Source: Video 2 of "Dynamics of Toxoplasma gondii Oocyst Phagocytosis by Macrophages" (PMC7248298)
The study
The authors bring single oocysts of the parasite Toxoplasma gondii (the environmentally resistant, walled stage, about 13 × 11 µm) into contact with single mouse macrophage-like RAW 264.7 cells, using optical tweezers or micropipettes, and follow each pair over time.

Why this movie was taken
It is the micropipette experiment, with a non-adherent, untreated macrophage at room temperature; adherent cells were studied separately at 37°C. Bright field, 40x objective, no fluorescent marker; the label colours are only annotation. In the first frame the oocyst is held by suction on the left pipette and the macrophage on the right pipette. The protocol is to press the oocyst gently to the macrophage for 1 min, quickly release the suction on the oocyst and withdraw its pipette, then watch the pair. Images were taken every minute; a clock in minutes is printed on later frames (42 min on the last), but not on the first. The oocyst strain (Me49 or VEG) is not stated for this movie. Scale bar 10 µm.

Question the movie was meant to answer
How do a non-adherent macrophage and an oocyst interact after a forced contact at room temperature, and over what time?

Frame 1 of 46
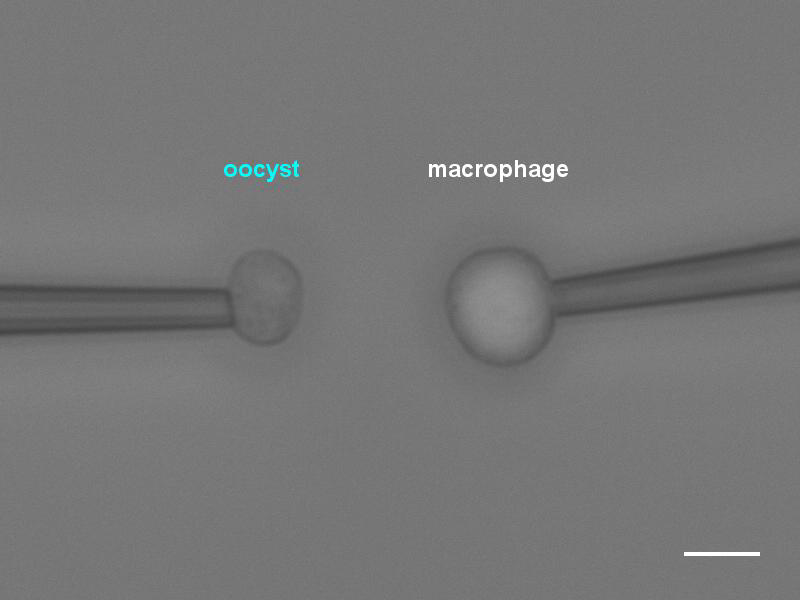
The macrophage is still at rest, a rounded cell about 15 µm across with a smooth outline and no visible protrusion toward the parasite. The oocyst sits on the opposite pipette, separated from it by nearly 20 µm of medium, so no contact signalling can have begun. At roughly 13 µm long, the oocyst is almost as large as the cell that may try to engulf it. Its stiff, layered wall protects the parasite in the environment; the faint internal texture does not let me judge whether sporozoites are present.

In phagocytosis generally, surface receptors bind a target, and actin polymerization pushes membrane around it as a cup while folds and internal vesicles supply extra membrane. Here no opsonin is mentioned, so recognition would probably depend on receptors that bind the wall directly, perhaps its glucans or glycoproteins. Wrapping such a target would need more than half as much membrane again as the cell's apparent surface, and cooling to room temperature should slow the machinery.

The forced one-minute contact bypasses the search step. It therefore asks whether this suspended cell, without substrate adhesion or spreading, can hold the oocyst once suction is released, and whether it then deforms around it, internalizes it or lets go.

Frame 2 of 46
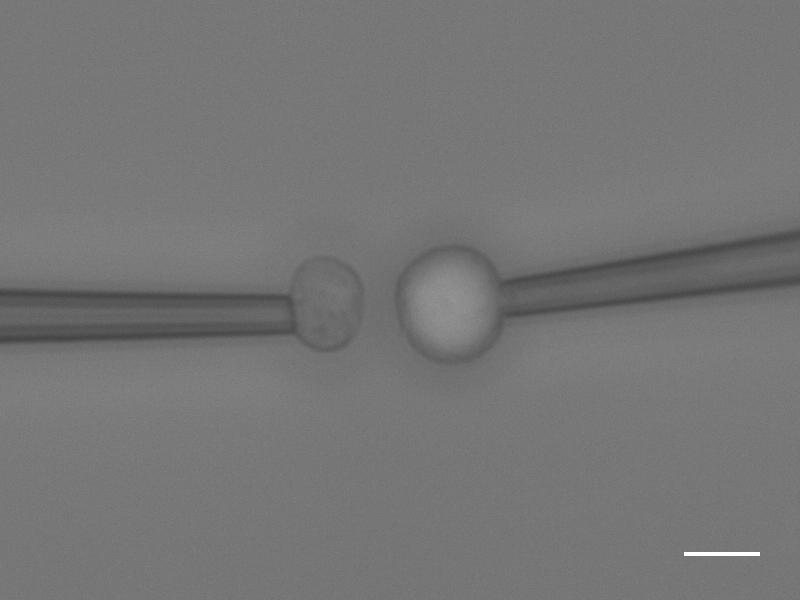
The macrophage has not yet responded to the parasite: the micromanipulators have closed the gap from nearly 20 to about 4–5 µm, and neither partner has moved by itself. The cell keeps its size and smooth, rounded outline, with no pseudopod or flattening on the side facing the oocyst. Its cortical actin and membrane tension are probably still at their resting balance, evenly distributed around the cell. Receptors that bind the wall directly cannot engage across this gap. Contact is not always needed, though: in other work, RAW macrophages at 37 °C stretched pseudopod-like extensions toward oocysts lying at a distance (PMC5027544). This suspended, cooler cell shows nothing of the kind during the approach, which may simply be too brief; filopodia too thin for bright field cannot be excluded.

The oocyst also keeps its shape under suction, as expected of its stiff wall. This is a useful baseline: if the macrophage later deforms beyond the gentle push itself, contact is the likely trigger.

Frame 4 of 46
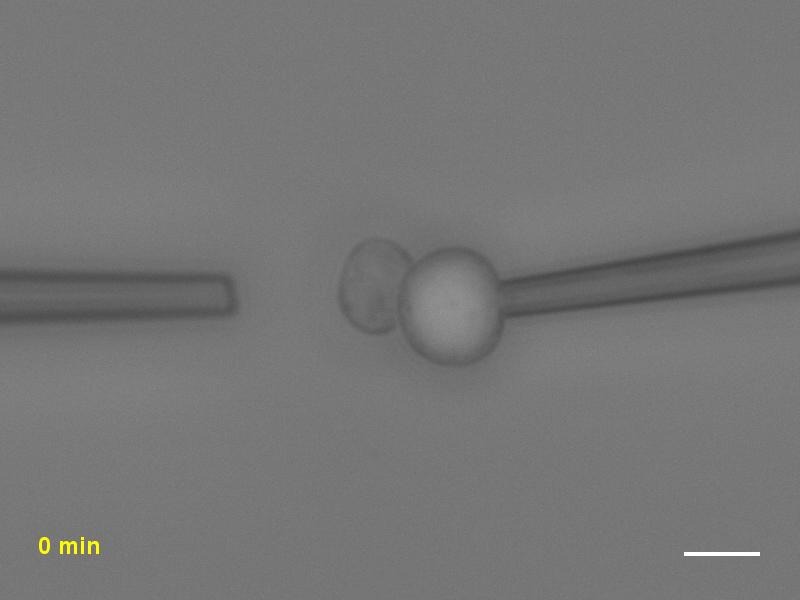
The macrophage now holds the oocyst without help: after the one-minute press, the freed pipette has withdrawn more than 10 µm and the parasite stays at the cell surface. A free oocyst would be expected to drift or sink within seconds, so this suggests early adhesion, though one frame cannot show how strong it is. In an earlier pipette study at room temperature, all nine oocysts tested became tightly adherent within a minute (PMC5027544). The receptor is unknown: Dectin-1 is a candidate, but its glucan ligand lies in the inner wall layer (PMC7389338), and stripping the outer layer did not clearly change uptake (PMC5027544). Nonspecific stickiness would look the same.

The oocyst shifted about 3 µm along and toward the cell during release, probably pushed by the pipette or flow, so the bond may still be able to roll or pivot. Their outlines now overlap by 1–2 µm, but the macrophage's edge remains round and continuous across the overlap. The oocyst therefore probably lies partly above or below the cell rather than inside it. No phagocytic cup or pseudopod is visible: binding has come before any visible actin-driven deformation.

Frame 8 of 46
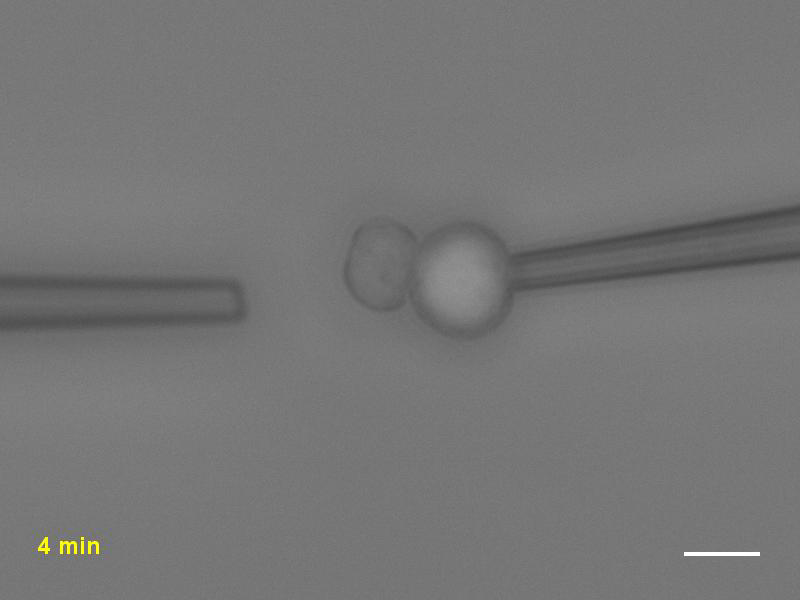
The macrophage keeps its hold on the oocyst for four minutes without engulfing it, and a small displacement between 3 and 4 min tests that bond. The cell and its holding pipette shift by about 4 µm while the other pipette stays put, and the oocyst travels with the cell. Co-movement with a displaced cell is stronger evidence for adhesion than simple proximity after release, although slow medium flow could have helped.

The oocyst trails slightly, and the overlap between the outlines shrinks from about 2 to 1 µm. The bond therefore probably allows a little pivoting, as a small contact patch would. This supports the earlier reading that the overlap was projection rather than uptake.

The macrophage remains round, with no visible cup or pseudopod. Receptor engagement, if it is occurring, has not yet produced visible membrane advance; room temperature, the large stiff target and a possible lack of opsonins could all delay it.

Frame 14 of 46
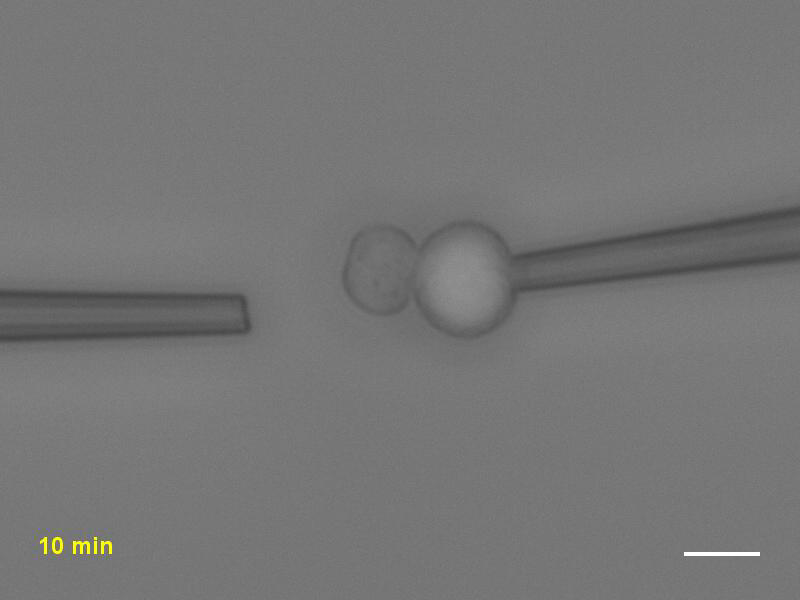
The macrophage keeps the oocyst bound through 10 min but still makes no visible move to engulf it. The bond appears stable but not rigid: while the cell body stays nearly still, the oocyst tilts slightly one way until about 7 min, then swings back by roughly 1–2 µm without detaching. Its outline changes a little during this swing, more probably because a stiff, ovoid wall is turning than because it is being squeezed. A small adhesive patch acting as a hinge would explain this, with weak flow or gravity supplying the force; active pulling by the cell is not needed.

The macrophage remains smooth and about 13 × 15 µm, with no cup or spreading edge, and the overlap does not grow. Binding without uptake is common at this stage: in an earlier study with the same kind of pipette contact at room temperature, all nine oocysts adhered, but by 10 min only three were partly and one fully internalized (PMC5027544). Because some pairs there advanced in the same time, cold alone does not explain this cell's wait; weak local signalling or too few engaged receptors may add to it, and submicron ruffles could escape bright field.

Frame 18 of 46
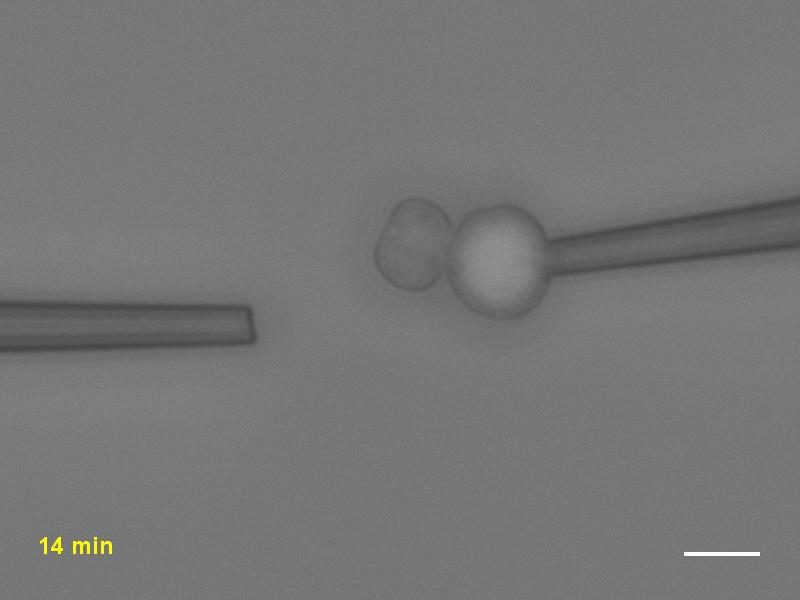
The macrophage keeps the oocyst attached through a second displacement and still does not engulf it. The pair barely moves until 13 min. By 14 min the holding pipette and cell have shifted about 5 µm, well beyond the small drift of the other pipette, and the oocyst has followed. Together with the earlier shift, this strengthens the case for adhesion, although bulk flow may have helped and the bond force remains unknown.

The oocyst ends about 1 µm farther along the cell surface, and its outline and internal texture change, especially at 12–14 min, suggesting that it turns about a small, compliant contact. A shallow concavity on the side away from the cell could be a wall dent rotating into view; active squeezing by the macrophage is unlikely there.

The macrophage stays about 13 × 15 µm and smooth-edged, with no visible cup, and the outlines now overlap by little or nothing. Fourteen minutes of binding therefore has not produced visible wrapping, probably because signalling or actin assembly remains too weak.

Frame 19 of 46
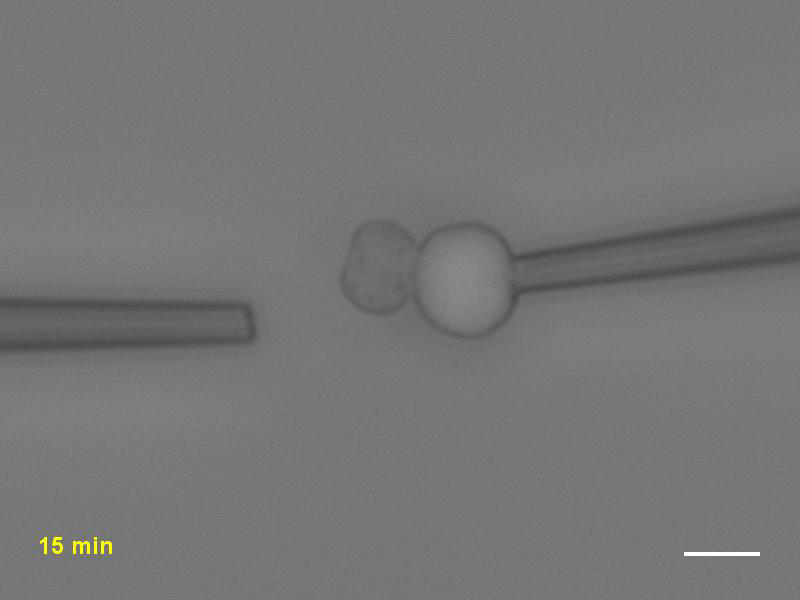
The macrophage is carried back to where it was at 13 min, and the oocyst comes back with it, still attached and not engulfed. Between 14 and 15 min the cell and its holding pipette move about 5 µm in the reverse direction and return to within about 0.3 µm of their earlier place, while the other pipette barely moves. The parasite follows almost exactly, changing its position relative to the cell by only about 0.5 µm. So exact a return suggests a brief knock of the holder that then relaxed; an image placed out of sequence would look the same, so this should not be counted with confidence as a separate test of the bond. It shows that the pair stays together, but not that the bond has strengthened, and surrounding fluid may have moved with it.

The cell remains about 13 × 15 µm, with no membrane arms around the parasite. Its slightly squarer shoulders near the pipette are clearer mainly because focus has changed, so they are not good evidence of a cortical response; the same applies to the oocyst's grainier interior. The oocyst's outer concavity now looks shallower, which fits a small rotation or the focus change better than squeezing. Adhesion thus remains uncoupled from visible uptake.

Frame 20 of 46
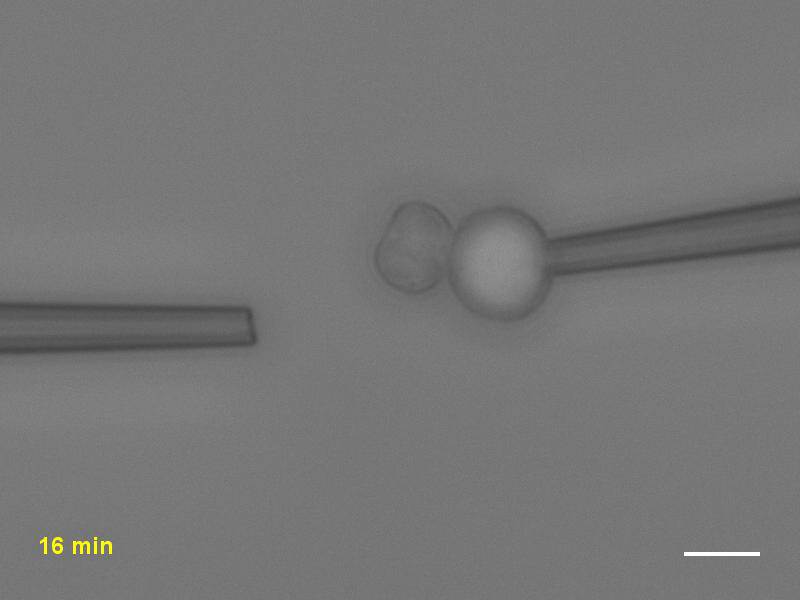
The macrophage is displaced by about 5 µm once more and keeps the oocyst attached, again without wrapping it. The movement undoes the return seen at 15 min, bringing the cell and its holding pipette back to within about 0.3 µm of their 14-min place. The released pipette stays nearly still, and the oocyst's position relative to the cell changes by only about 0.5 µm. Faithful following still favours a lasting adhesive patch over chance proximity, but the cell has only gone back and forth between the same two positions, so these steps add less than independent pulls would. Fluid carried along with the pair could also reduce the load, and the frames cannot tell whether bonds are accumulating.

The macrophage stays about 13 × 15 µm. Its softer, darker rim and the loss of the squarer shoulders accompany defocus, so they are not evidence of cortical thickening or relaxation. The oocyst's outline is sharper as the cell's blurs, suggesting that the two sit at slightly different heights and touch away from the cell's equator. Its slightly altered outline probably reflects a small tilt. With no visible membrane arms or growing overlap, adhesion still has not led to detectable cup formation at 16 min.

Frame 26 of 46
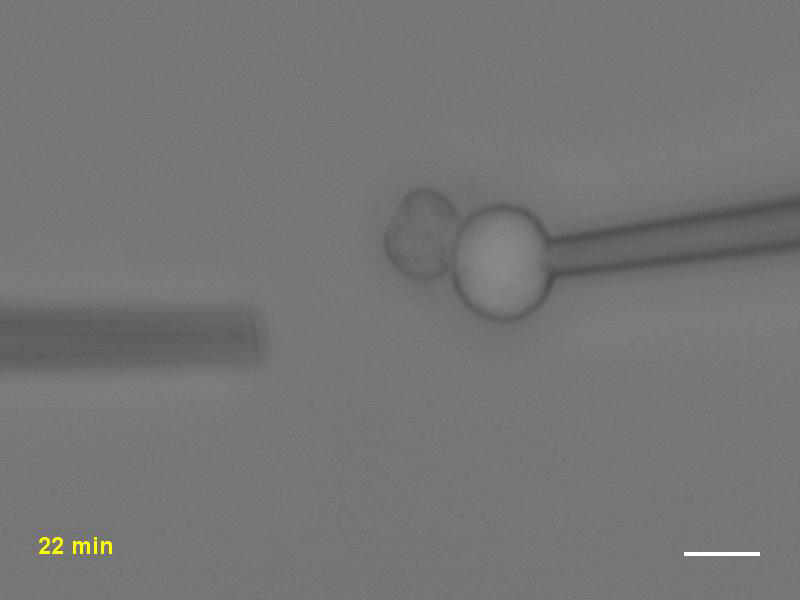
The macrophage still holds the oocyst at 22 min, and the parasite now pivots around the cell surface with little sign of sinking into it. The cell stays almost stationary, yet the oocyst's centre moves about 1.5 µm along the cell's edge, mostly between 20 and 22 min. The distance between their centres in the image falls only slightly, from about 11.4 to 10.8 µm, so if the parasite has begun to sink in or to swing above or below the cell, it has not gone far.

Since the holding pipette barely moves, the pivot needs another cause. Weak flow or gravity acting on a hinge-like contact is the simplest, as for the earlier reversible swing. Slow cortical actin flow dragging bound receptors could look similar, but nothing here singles it out. The contact is therefore still compliant.

The macrophage remains about 13 × 15 µm with no membrane arms; its sharper rim is a focus change. Uptake is still not detectable.

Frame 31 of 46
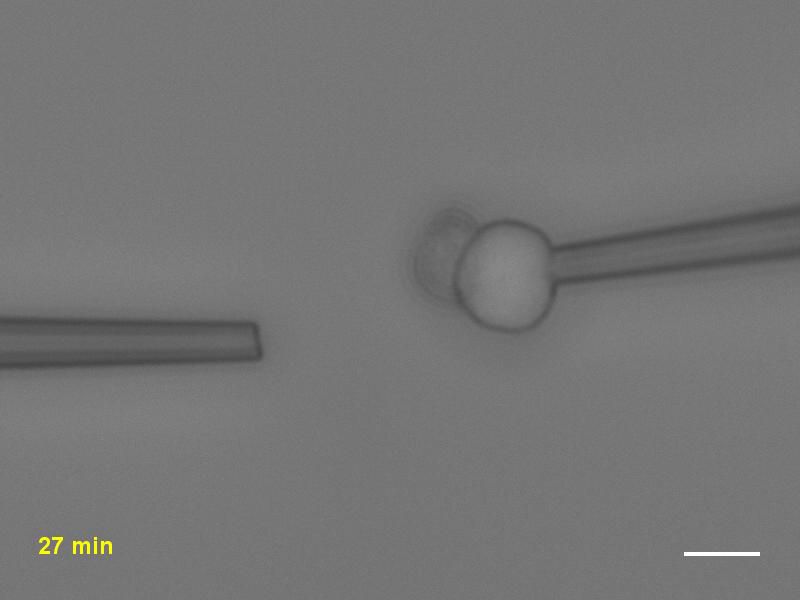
The oocyst probably swings out of the focal plane around the macrophage, still attached, rather than being drawn inside. From 22 to 27 min the distance between their centres in the image falls steadily from about 11 to 7.5 µm, faster at first, and the apparent overlap grows to 4–5 µm. The move speeds up as the cell and its pipette shift by about 1 µm between 22 and 23 min, a jolt that may have helped tip the parasite. The macrophage's edge nevertheless crosses the overlap unbroken and keeps its curvature. At 25 min the parasite is crisp and the cell soft; at 27 min the oocyst blurs into fringes while the cell and its pipette are sharp. The two therefore lie at different heights. If the true separation stayed constant, the oocyst would be roughly 8 µm above or below the cell's equator.

A dense oocyst slowly sinking on a compliant adhesive hinge would produce this, although focus alone does not give the direction. A falling distance in the image cannot by itself show uptake, because such pivoting has the same effect in projection. The macrophage stays about 13 × 15 µm with no visible membrane arms, but the contact is now partly hidden, so a shallow cup there cannot be excluded.

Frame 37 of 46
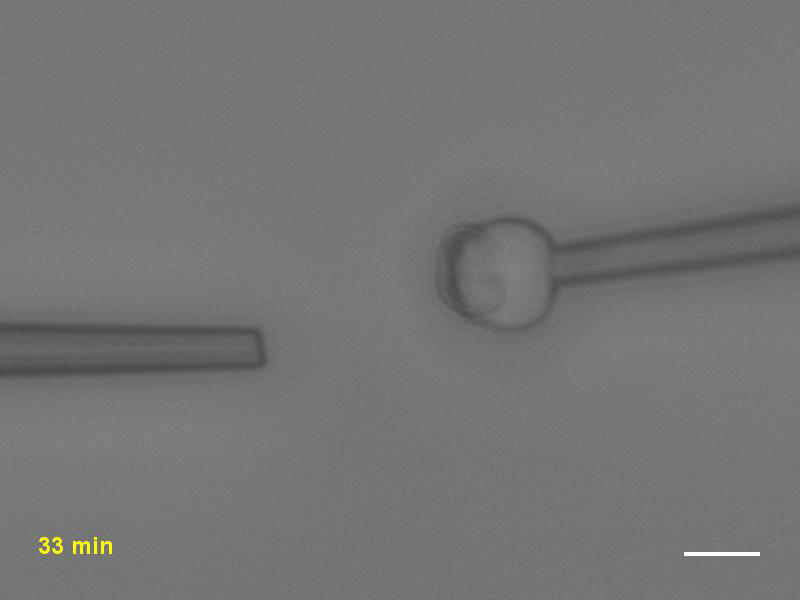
The oocyst moves farther over or into the macrophage's outline, and uptake is now a real possibility, though still unproven. While the cell and its pipette stay almost still, the centre-to-centre distance in the image falls from about 7.5 to 4.5 µm. The part of the parasite projecting beyond the cell shrinks from about 5 to 2.5 µm, mostly between 29 and 32 min, then nearly stops.

The parasite's wall becomes crisp again from 28 min and shows through the cell, but the cell's own rim softens at the same moment. Focus has moved toward the parasite, so the two probably still lie at different heights. Continued swinging above or below the cell can therefore explain this phase. Alternatively, a slow actin-driven cup may be advancing around the wall from above or below, or pulling it inward at an angle; in other work, actin inhibition left oocyst attachment normal but blocked uptake (PMC5027544).

At their overlap, the macrophage's edge has become a thick, dark crescent, which could be folded membrane or simply superimposed refractile edges. The crescent does not clearly advance over the parasite: it stays within about 0.5 µm while the oocyst's far edge moves inward. With no distinct arms and part of the oocyst still outside the cell's original outline, complete engulfment is not shown.

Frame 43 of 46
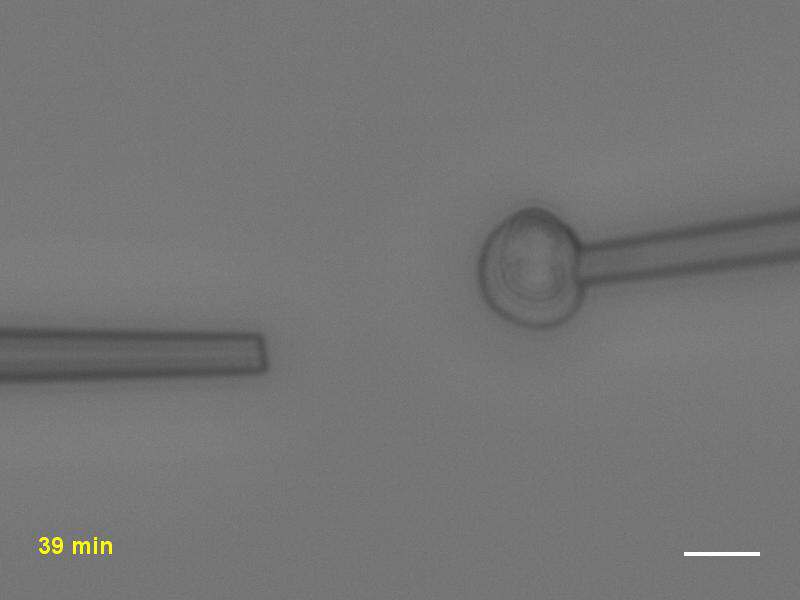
The oocyst now lies entirely within the macrophage's outline, making engulfment more likely, though its depth remains unresolved. Its last projecting part disappears at 34–35 min, so the stall at 33 min was only a pause. By 36–37 min its whole contour is seen inside a continuous cell rim. It then crosses about 4 µm, relative to the cell's holding pipette, toward that pipette and reaches the cell's flank beside it by 39 min. The parasite travels with the cell when the pipette jumps another 2.6 µm between 37 and 38 min. At that flank the outline rises by 1–2 µm into a smooth, thick dome, which could be membrane stretched over the wall or the oocyst's own wall reaching past the cell.

Actin-driven cup advance with membrane supplied from folds could explain the entry. At 38–39 min the parasite's wall and the cell's rim are both fairly crisp in one image although their centres almost coincide; a stiff oocyst still outside would be about 11 µm higher or lower and should be more blurred than at 27 min. Seeing it through the cell may alter its focus. Against full enclosure, it should add roughly half the cell's volume, yet the outline stays about 13.5 × 15.5 µm, unless the cell has bulged along the viewing axis.

The parasite's two-lobed contour at 36–37 min becomes rounder. A dented wall that rotates would do this; the lobes might also be two sporocysts, of similar size.

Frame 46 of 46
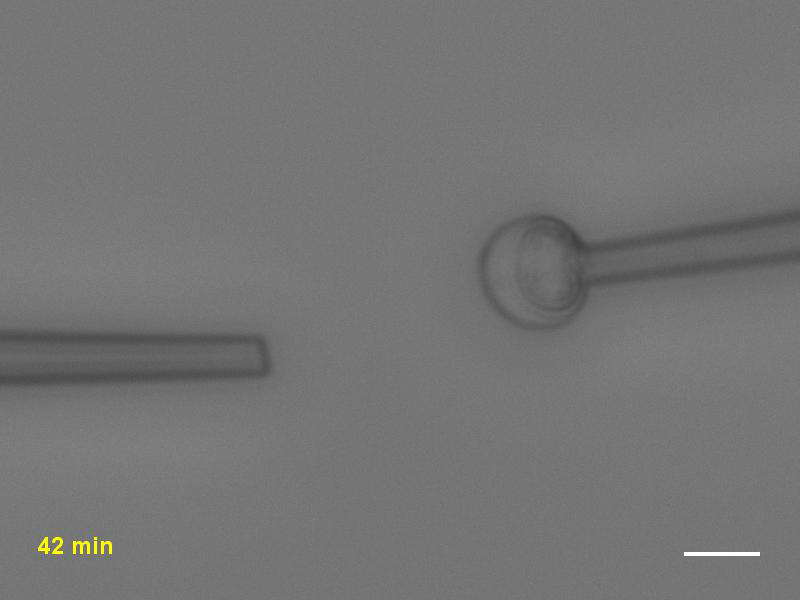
The macrophage now has the oocyst against its pipette-held side, and engulfment remains the likely but unproven outcome. The dome persists at 40 min, then flattens by 41 min as the oocyst moves about 1.5 µm toward the pipette and the cell's midline and almost stops. The cell edge thus follows the parasite and rounds up behind it, as a deformable cell surface would over a stiff body, although the dome could instead have been the oocyst's own wall extending past the cell.

Residual suction, cortical flow or rolling could drive this shift. The parasite's wall and the cell's rim stay about equally crisp, with their centres only about 2 µm apart in the image. That favours similar heights, and so a position inside the cell, over an oocyst riding some 11 µm above or below it. Still, the outline remains about 14 × 15 µm, so the volume problem persists, and bright field cannot show whether the cup has sealed.

Overall, adhesion was evident soon after release, the oocyst moved over or into the cell from about 22 min, and it lay within its outline by about 35 min. This is slow but not out of range: in similar room-temperature pairs, only one of nine oocysts was fully internalized after 10 min (PMC5027544).

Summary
The macrophage captured the oocyst by adhesion first and changed its relation to it only much later. Surface receptors probably bound the parasite's wall during the one-minute press, though which ones is unknown. After release, the oocyst stayed attached and followed the cell when the holding pipette shifted at 4 min, moved back and forth between two positions at 14–16 min, and shifted again at 23 and 38 min. It swung slightly as if on a small, compliant patch. Until about 22 min the cell stayed round, with no visible cup or pseudopod.

From 22 to 33 min the oocyst moved over or into the cell's outline. Parasite and cell could not both be brought into sharp focus for most of this phase, so they lay at different heights, and pivoting or an entry from above or below explains it well. It lay within the outline by about 35 min, then crossed toward the holding pipette by 39–41 min and nearly stopped.

By 38–42 min the parasite's wall and the cell's rim were about equally crisp with their centres only 1–2 µm apart. This favours slow wrapping over rolling across the outside, where a stiff oocyst would sit some 11 µm higher or lower. The cell's outline never clearly enlarged, and membrane closure was not visible.

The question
The movie answers much of this. It shows clearly that a suspended macrophage at room temperature can hold an oocyst after brief forced contact, for the whole 42 min (frames 4, 8, 18–20 and 46). It also dates the later change: movement over or into the cell begins around 22 min (frames 26–31), and the whole parasite lies within the outline at about 35–36 min (frames 39–40). The movie's own legend gives complete internalization at 36 min, which matches that moment.

The frames alone make internalization likely, not certain, because one bright-field plane cannot show whether membrane sealed around the wall. This is also a single pair without an adherent or 37 °C comparison, so it cannot show what causes the delay. In an earlier study of similar pairs at room temperature, all nine oocysts adhered, and after 10 min three were partly and one fully internalized (PMC5027544), so speed varies between pairs even at the same temperature.

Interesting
Adhesion lasted about 20 min before any large relocation. This could mean slow receptor recruitment or signalling below a threshold, although passive pivoting, perhaps helped by a 1 µm jolt of the pipette at 23 min, may have started the change. I am confident of the lag, not its cause. In other work cytochalasin D spared oocyst attachment but blocked uptake (PMC5027544); the same drug here, with an actin reporter and temperature varied, would show whether the late phase is actin-driven.

The outline stayed near 14 × 15 µm, although enclosing the oocyst should add roughly half the cell's volume, widening a sphere by about 2 µm. The oocyst may therefore lie partly outside, or the cell may have bulged along the viewing axis. I am fairly sure of the mismatch, which is the main evidence against full enclosure. Confocal stacks with a membrane dye and an outside-only oocyst label would resolve it.

The oocyst crossed to the pipette-held side while its two-lobed contour became rounder. Cortical flow, residual suction or rolling could move it; a rotating dent, or two sporocysts coming in and out of view, could explain its shape. My confidence in any one cause is low. Varying suction and tracking a wall mark in three dimensions would separate them.

